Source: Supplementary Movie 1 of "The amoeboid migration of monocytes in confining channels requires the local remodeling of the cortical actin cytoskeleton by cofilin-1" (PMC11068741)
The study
The authors place THP-1 cells, a human acute monocytic leukemia line used as a model for monocytes, in narrow PDMS microchannels coated with VCAM-1 (1 µg/mL) to simulate the microvasculature surface. They film the cells and test what actin regulators and myosin contractility do in their migration.

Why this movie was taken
It is part of the basic description of cells under channel confinement, with no siRNA or drug treatment stated. One THP-1 monocyte-like cell expresses LifeAct-EGFP (lentiviral), which marks filamentous actin; brighter grey means more signal. Single greyscale panel, with the long axis of the cell running vertically in the frame. Channels are 3 µm high, 8 µm wide and 100 µm long. The printed clock runs from 0 to 265 min, about 5 min between frames. No scale bar is visible in the frames supplied.

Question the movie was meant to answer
How do the position of the cell, the shape of its two ends and the distribution of F-actin change over time in the channel?

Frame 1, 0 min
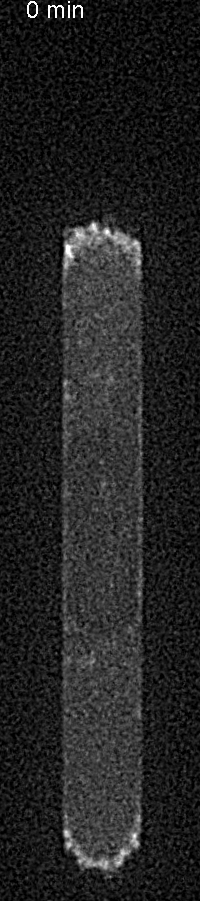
A THP-1 monocyte has squeezed into a channel small enough to press on it from all sides, a stand-in for a monocyte in a fine vessel. The wall's VCAM-1 can be gripped by the integrin VLA-4 (α4β1), which monocytes carry. In migrating leukocytes generally, Arp2/3 and formins polymerise actin to push the front, while myosin II contracts the cortex and draws in the rear; under confinement, contractility and cortical flow can also drive movement with little adhesion. LifeAct-EGFP reports F-actin here, but not myosin, integrins or filament polarity, so the film tests whether actin at the two ends predicts which one leads.

At the start the cell is a plug spanning the channel's width and, taking that width as 8 µm, roughly 65 µm long. Its F-actin is concentrated at both free ends, with only a thin cortex along the walls and weak, diffuse signal inside, some of it probably unbound reporter. The ends already differ: one is blunt, with a thicker, ragged actin band strongest near the wall corners, while the other is a smooth dome with a thin, beaded rim. The blunt end may be the protruding front, but a contractile rear can also gather actin, so one frame cannot settle direction.

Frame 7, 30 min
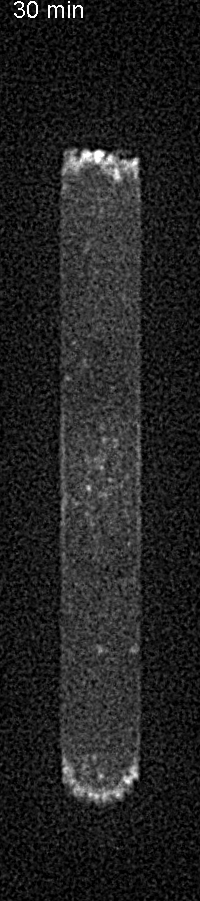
The monocyte is migrating with its blunt, actin-rich end in front, which settles the direction left open earlier. Taking the channel as 8 µm wide, the front advances about 7 to 8 µm and the domed rear follows by about 7 µm, so the cell moves at roughly 0.25 µm/min with almost constant length. Extension and retraction are therefore well coupled.

The leading F-actin keeps rearranging into short-lived clumps and ragged bulges. At 10 min a faint, actin-poor bulge juts ahead of one corner; by 15 min its tip has pulled back, while the actin band there has advanced. This resembles a bleb regaining cortex, though a thin lamellar protrusion is possible. The rear keeps its smooth actin rim, which probably supports myosin-driven retraction, but myosin is not visible. A faint F-actin spot in the rear half stays almost fixed to the channel as the cell passes, perhaps marking wall contact; LifeAct alone cannot show adhesion.

In mid-body the cell carries a slightly dim, round-ended region roughly 20 µm long that fills the channel and moves forward with it. This is probably the squeezed nucleus, which holds less reporter than cytoplasm, although it is unlabelled. Cortical F-actin is brighter along the walls beside it, and faint puncta overlie its rear half by 30 min.

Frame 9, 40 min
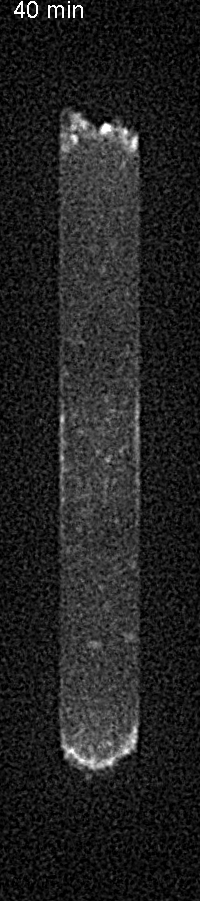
The monocyte keeps crawling, now apparently by pushing out one front corner at a time. At 35 min a rounded lobe with a faint F-actin rim and dim interior swells about 2 µm past the bright band at one corner. By 40 min its tip has drawn back, and dense F-actin fills that corner further forward than at 30 min. Meanwhile the opposite corner has pushed ahead about 3 µm, with actin clumps behind a faint edge. This strengthens the bleb reading: pressure probably lifts membrane off weak cortex, then actin reassembles beneath it and holds part of the gain. Five-minute sampling cannot exclude Arp2/3-driven protrusion.

The rear advances about 3 µm in two similar steps, roughly 0.3 µm/min, so retraction stays steadier than the fluctuating front. Its beaded actin rim becomes thinner and more continuous, consistent with a cortex under tension. Two F-actin spots in the rear half lag well behind the cell's advance, but shift slightly forward, so any wall anchorage is not rigid.

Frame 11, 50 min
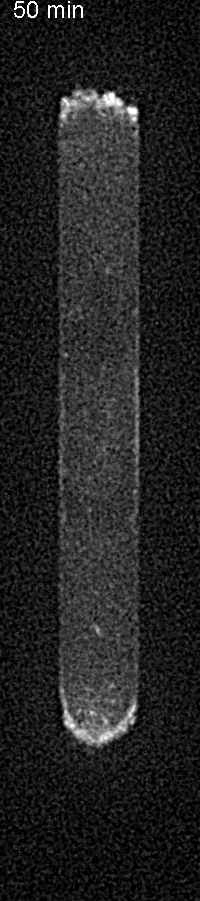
The monocyte keeps crawling at roughly 0.25 to 0.3 µm/min, but protrusion shifts from the corner that led at 40 min to the middle and the other side of the front. The notch there is overtaken by 45 min, when two dim lobes swell past the actin band while the earlier leading corner stalls and fills with F-actin. By 50 min dense F-actin occupies much of this advanced central front, and one corner now lags. Again, weak actin precedes strong actin, as in bleb-like expansion followed by cortex rebuilding, though branched-actin protrusion remains possible.

The rear advances nearly 3 µm, keeping pace with the front. Its F-actin rim turns ragged at 45 min, with loose patches just inside it, then thickens and smooths by 50 min into a narrower dome pulling away from the side walls. That reverses the thinning noted earlier and suggests cortical actin is being compacted by contraction, or carried rearward; myosin is unseen. The remaining rear spot barely moves at first, then keeps pace with the cell, weakening the wall-anchorage idea, if it is the same structure.

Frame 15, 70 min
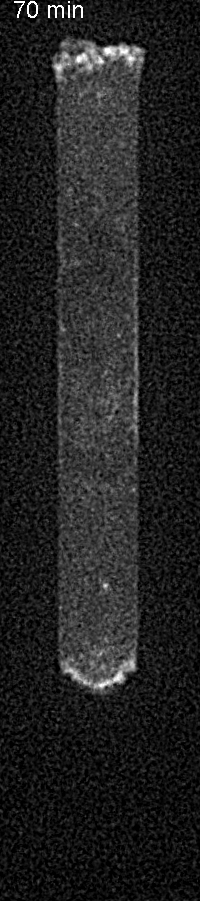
The monocyte keeps crawling at about 0.25 to 0.3 µm/min, with its front and rear gaining 5 to 6 µm. At 55 min dim lobes swell beyond the central actin band; by 60 min dense F-actin clumps occupy that advanced edge. New faint lobes appear at 65 and 70 min, so the front repeats its expand-then-fill cycle, still compatible with blebbing or branched-actin protrusion. By 70 min the front flares about 15% wider than the body, perhaps because it is entering a wider part of the channel or its exit.

The rear's actin rim breaks into scattered patches at 55 min, regains a clumpy edge at 60 min, then becomes a thin, shallow arc by 70 min. Over the last 5 min the rear advances about 2 µm, against roughly 1.2 µm in earlier steps, so a rebuilt, contractile cortex may pull harder, though one step is weak evidence and myosin is unseen. The interior spot mostly travels with the cell, further weakening the anchorage idea.

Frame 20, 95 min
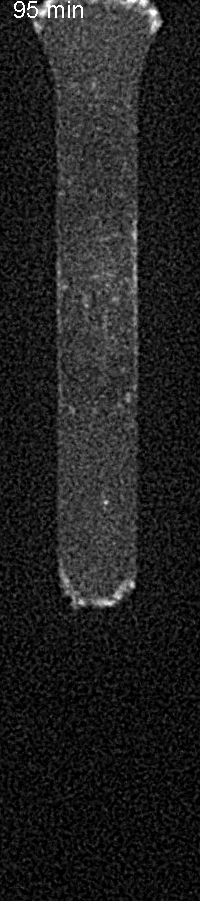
The monocyte's front is spreading into a wider space while its rear stays confined, supporting the earlier suggestion of a channel exit. The front widens from about 9 to 13 µm, but the flare starts at nearly the same fixed place throughout, so wall geometry probably shapes it. Dim lobes and bright F-actin clumps persist until about 85 min. By 90 min F-actin lines a smoother, convex front, perhaps because weaker confinement lowers pressure and blebbing; by 95 min its tip is cut off by the field edge.

The rear gains about 8 µm unevenly: roughly 2 µm by 75 min, only 2 µm over the next 10, then over 4 µm in the last 10. Cytoplasm entering the wider space may relieve resistance, with contraction helping. The rear rim is dense before a slow step and patchy before a fast one, so the earlier link between a rebuilt rim and stronger pulling is not supported. The rear F-actin spot advances with the rear, making fixed wall anchorage unlikely.

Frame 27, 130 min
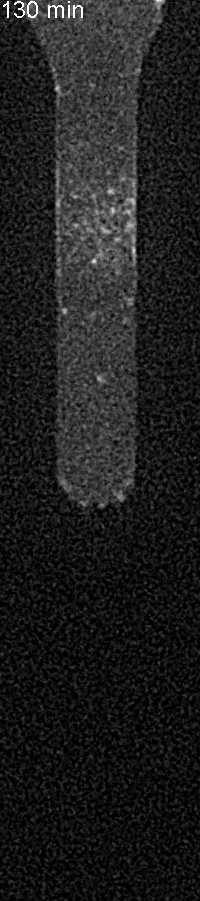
The monocyte keeps draining from the channel into the wider space, but its rear slows. The rear gains nearly 6 µm in the first 15 min, about 4 µm in the next 15 and less than 0.5 µm in the last five. The flare stays fixed as the leading actin edge passes out of view, reinforcing the exit interpretation but leaving front advance and total length unmeasurable.

The rear's F-actin rim loses strength through the interval, from about twice the brightness of the cell just ahead of it to about 1.2 times. It is ragged and lopsided at 110 min and down to sparse patches by 130 min. Weaker contractility could explain the slowing, but unseen resistance at the front could too, and patchy rims preceded fast steps earlier.

Meanwhile, the F-actin puncta over the probable nucleus become denser, with a brighter cortex along one wall. The zone shifts forward with the cell, arguing against fixed adhesions. In dendritic cells, compression assembles F-actin around the nucleus (PMC4796365) or just ahead of it (PMC12307229), so a similar response is a reasonable guess here. The cytoplasm keeps its brightness, which makes simple bleaching an unlikely cause of the fading rear.

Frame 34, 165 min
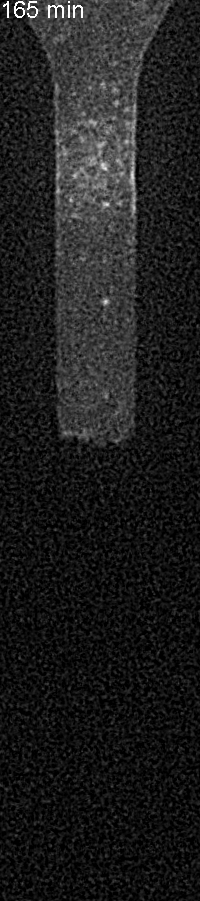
The monocyte's stall at 130 min was brief: its rear resumes retracting and gains about 6.5 µm in uneven steps. Its F-actin rim recovers only slightly at 135 to 140 min, as the rear advances 2.5 µm, and stays far weaker than it was before 100 min. The rear then slows while narrowing into a dome. At 155 min a small bright F-actin knob sits at the dome's tip; by 160 min the knob has gone and the rear has jumped about 2 µm, as if a last attachment or membrane remnant let go, though that is a guess. Another near-stop follows, with the rear flattened and its actin patchy.

The interior F-actin spot slides forward more smoothly, drawing ahead of the rear until about 150 min before the rear catches up. Contents and rear cortex therefore are not rigidly coupled, perhaps because membrane friction releases intermittently.

The mid-body puncta and cortex along both walls brighten at 155 min, then mostly fade, leaving one thick cortical patch by 160 min. The rear cytoplasm dims in the same frame, so a focus shift towards the surface cortex may explain much of this flash, and a contractile pulse is unproven. The actin-rich zone advances about 6 µm towards the exit, matching the rear, as expected if it travels with the nucleus.

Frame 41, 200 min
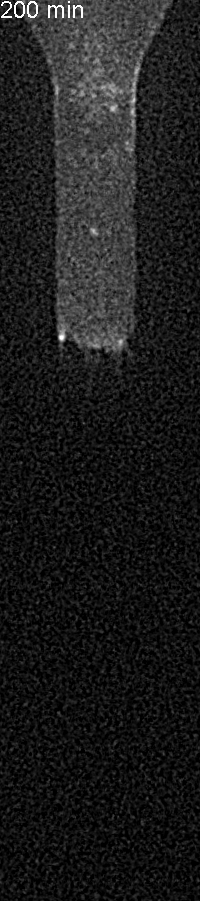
The monocyte's rear now retracts more evenly, gaining about 9 µm at roughly 0.26 µm/min, and starts to leave thin F-actin-containing threads behind it. One short thread is clear at 180 min, several by 190 min and the longest, about 3 µm, at 195 min; by 200 min they are faint and F-actin is concentrated at the rear corners. They resemble retraction fibres, suggesting membrane still held at discrete sites, perhaps by VLA-4 on VCAM-1, although the integrin is unseen.

The mid-body puncta and wall cortex brighten again, with peaks at 175 and 185 min and a dip between them. No rear jump follows, weakening the idea that this actin pulse drives retraction, and focus may again contribute because the rear cytoplasm dims at both peaks. The zone's centre moves into the channel mouth at about the rear's speed until 190 min, while its trailing edge draws in faster, at about 0.4 µm/min, so the zone shortens before thinning out by 195 min. That fits an actin response relaxing as compressed contents leave confinement. At 200 min the dim, round-ended region is visible behind the remaining mouth puncta, its rear edge still about 5 µm inside the channel, so the probable nucleus is only partly out. The interior spot slows after 175 min, so the contents do not advance as one block.

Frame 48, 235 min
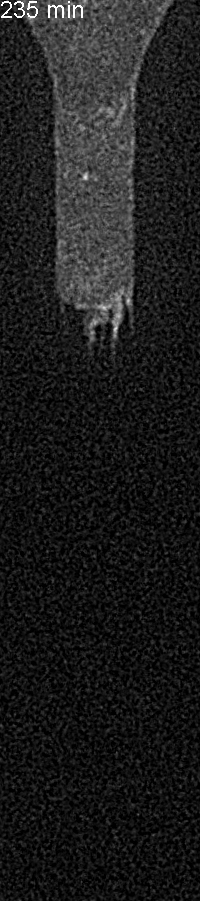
The monocyte's rear slows to roughly 0.1 µm/min, gaining about 3 µm, as it trails thicker, F-actin-rich retraction fibres. From 205 min they gather mostly on one half of the rear, first as a looped strand, then as branching bundles about 6 to 7 µm long by 230 min. Their visible tips stay nearly fixed from 220 to 230 min, supporting attachment to the channel, perhaps through VLA-4 and VCAM-1. By 230 min the other half is a smooth, free dome, so adhesion release is probably uneven. By 235 min the rear flattens and the bundles thin and shorten slightly.

Tethering may explain the slowing: over half of the gain comes by 220 min, and the interior spot advances about 5.5 µm, outrunning the rear. Resistance at the unseen front or at the mouth remains possible.

The mouth puncta thin to a few scattered spots after 200 min. The rounded rear edge of the dim, probable nucleus then creeps forward by 4 to 5 µm, reaching the channel mouth by about 235 min. The F-actin streak that appears near one wall at 235 min lies at this edge, so it may form around the nucleus as its last part leaves confinement, although one frame cannot show cause.

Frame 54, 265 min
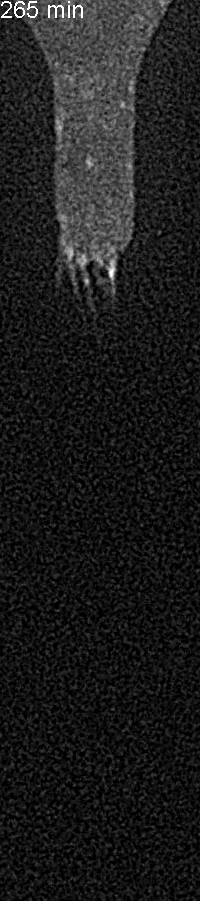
The monocyte's rear regains some speed, about 5 µm at roughly 0.17 µm/min, although its trailing F-actin-rich tethers spread from one half to most of its width. Nearly half of this gain comes in one jump of about 2 µm between 235 and 240 min, as the bundles draw into a looped clump; afterwards the rear averages only about 0.1 µm/min. The jump suggests that a tether let go, or that resistance fell as the probable nucleus left the mouth. Its dim rear edge reaches the start of the flare by about 245 min.

Tethers appear on the other half by 245 min, and at 250 min the rear is a wedge whose actin-rich edges converge on one thick central fibre. That shape suggests tension focused on a few attachments. The longest tip hardly moves from 250 to 255 min while other parts of the rear advance, then shortens or fades by 260 min, consistent with release. Several fibres with bright bases remain at 265 min, so tethers alone do not set retraction speed; VLA-4 involvement remains a guess.

The interior spot now gains only about 1.5 µm, so the rear catches up, perhaps as stored tension is released. The mouth streak fades, and a wall patch that is bright at 260 min is fainter by 265 min. The film ends with roughly 17 µm of cell still confined and its front unseen.

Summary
A THP-1 monocyte crawls as a 65 µm plug filling its channel, with F-actin concentrated at both free ends. In confined leukocytes generally, actin polymerisation and pressure push the front while myosin II contracts the rear; only F-actin is visible here. From 0 to 50 min the blunt, actin-rich front and domed rear each gain about 13 µm at roughly 0.25 µm/min, so extension and retraction are coupled. The front repeatedly swells into dim lobes that F-actin then fills, resembling blebbing with cortex repair, though branched-actin protrusion is possible.

From about 70 min the front flares into a wider space, probably the channel exit, and leaves view by 95 min. The rear's F-actin rim weakens strongly between 95 and 130 min, while F-actin puncta grow denser over a dim, round-ended mid-body region that is probably the nucleus. The rear continues unevenly, stalling near 130 min. From 180 min it trails F-actin-containing tethers, and from 200 to 265 min it averages about 0.13 µm/min, as the dim region passes out through the channel mouth. Roughly 17 µm of cell is still confined at the end.

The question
The movie answers partly. Position is clear for the rear, which advances about 60 µm in 265 min, but the front can be followed only to about 95 min. The two ends differ throughout: a ragged, clumpy leading edge (0 and 50 min) becomes a wide flare at the exit (95 min), while the domed rear flattens (200 min) and frays into tethers (265 min). F-actin starts in rims at both ends, with faint mid-body puncta from about 30 min. The rear rim then fades as mid-body puncta and wall cortex strengthen, peaking at 155 to 185 min, before F-actin gathers at the rear corners and in the tethers. Step by step, the rear rim's brightness does not predict retraction speed. One cell, without myosin or adhesion markers, cannot show what causes these changes.

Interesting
1. Clear rear tethers appear only late, at 180 to 265 min. They may be retraction fibres held by VLA-4 on VCAM-1, exposed as the cell leaves confinement. Pulled THP-1 cells do form membrane tethers anchored by this pair (PMC3656870), but those are described as locally decoupled from the cytoskeleton, whereas these contain F-actin. The tethers are clear, their tips sometimes nearly fixed, and the rear jumps about 2 µm at 235 to 240 min as they rearrange; the integrin link is a guess. Test by imaging α4 integrin and by blocking VLA-4 or omitting VCAM-1.

2. Mid-body F-actin puncta travel with the probable nucleus, strengthen from about 105 min and thin out as the zone enters the exit. They could be actin responding to compression, as reported around the nucleus (PMC4796365) or ahead of it (PMC12307229) in dendritic cells. The slow rise is clear, but the flashes at 155, 175 and 185 min coincide with dimmer rear cytoplasm and may be partly focus. An F-actin streak at the dim region's rear edge, as it reaches the mouth at 235 min, fits a nuclear link. Test with a nuclear dye, z-stacks and Arp2/3 inhibition.

3. An F-actin spot in the rear half travels with the cell but repeatedly out of step with the rear edge. It stays almost fixed to the channel for the first 45 min and outruns the rear at 200 to 235 min. Contents and rear cortex may therefore be loosely coupled, with the cortex slipping and catching. Confidence is moderate, since its identity across frames is probable but unproven. Test with faster imaging, organelle and myosin markers, and blebbistatin.

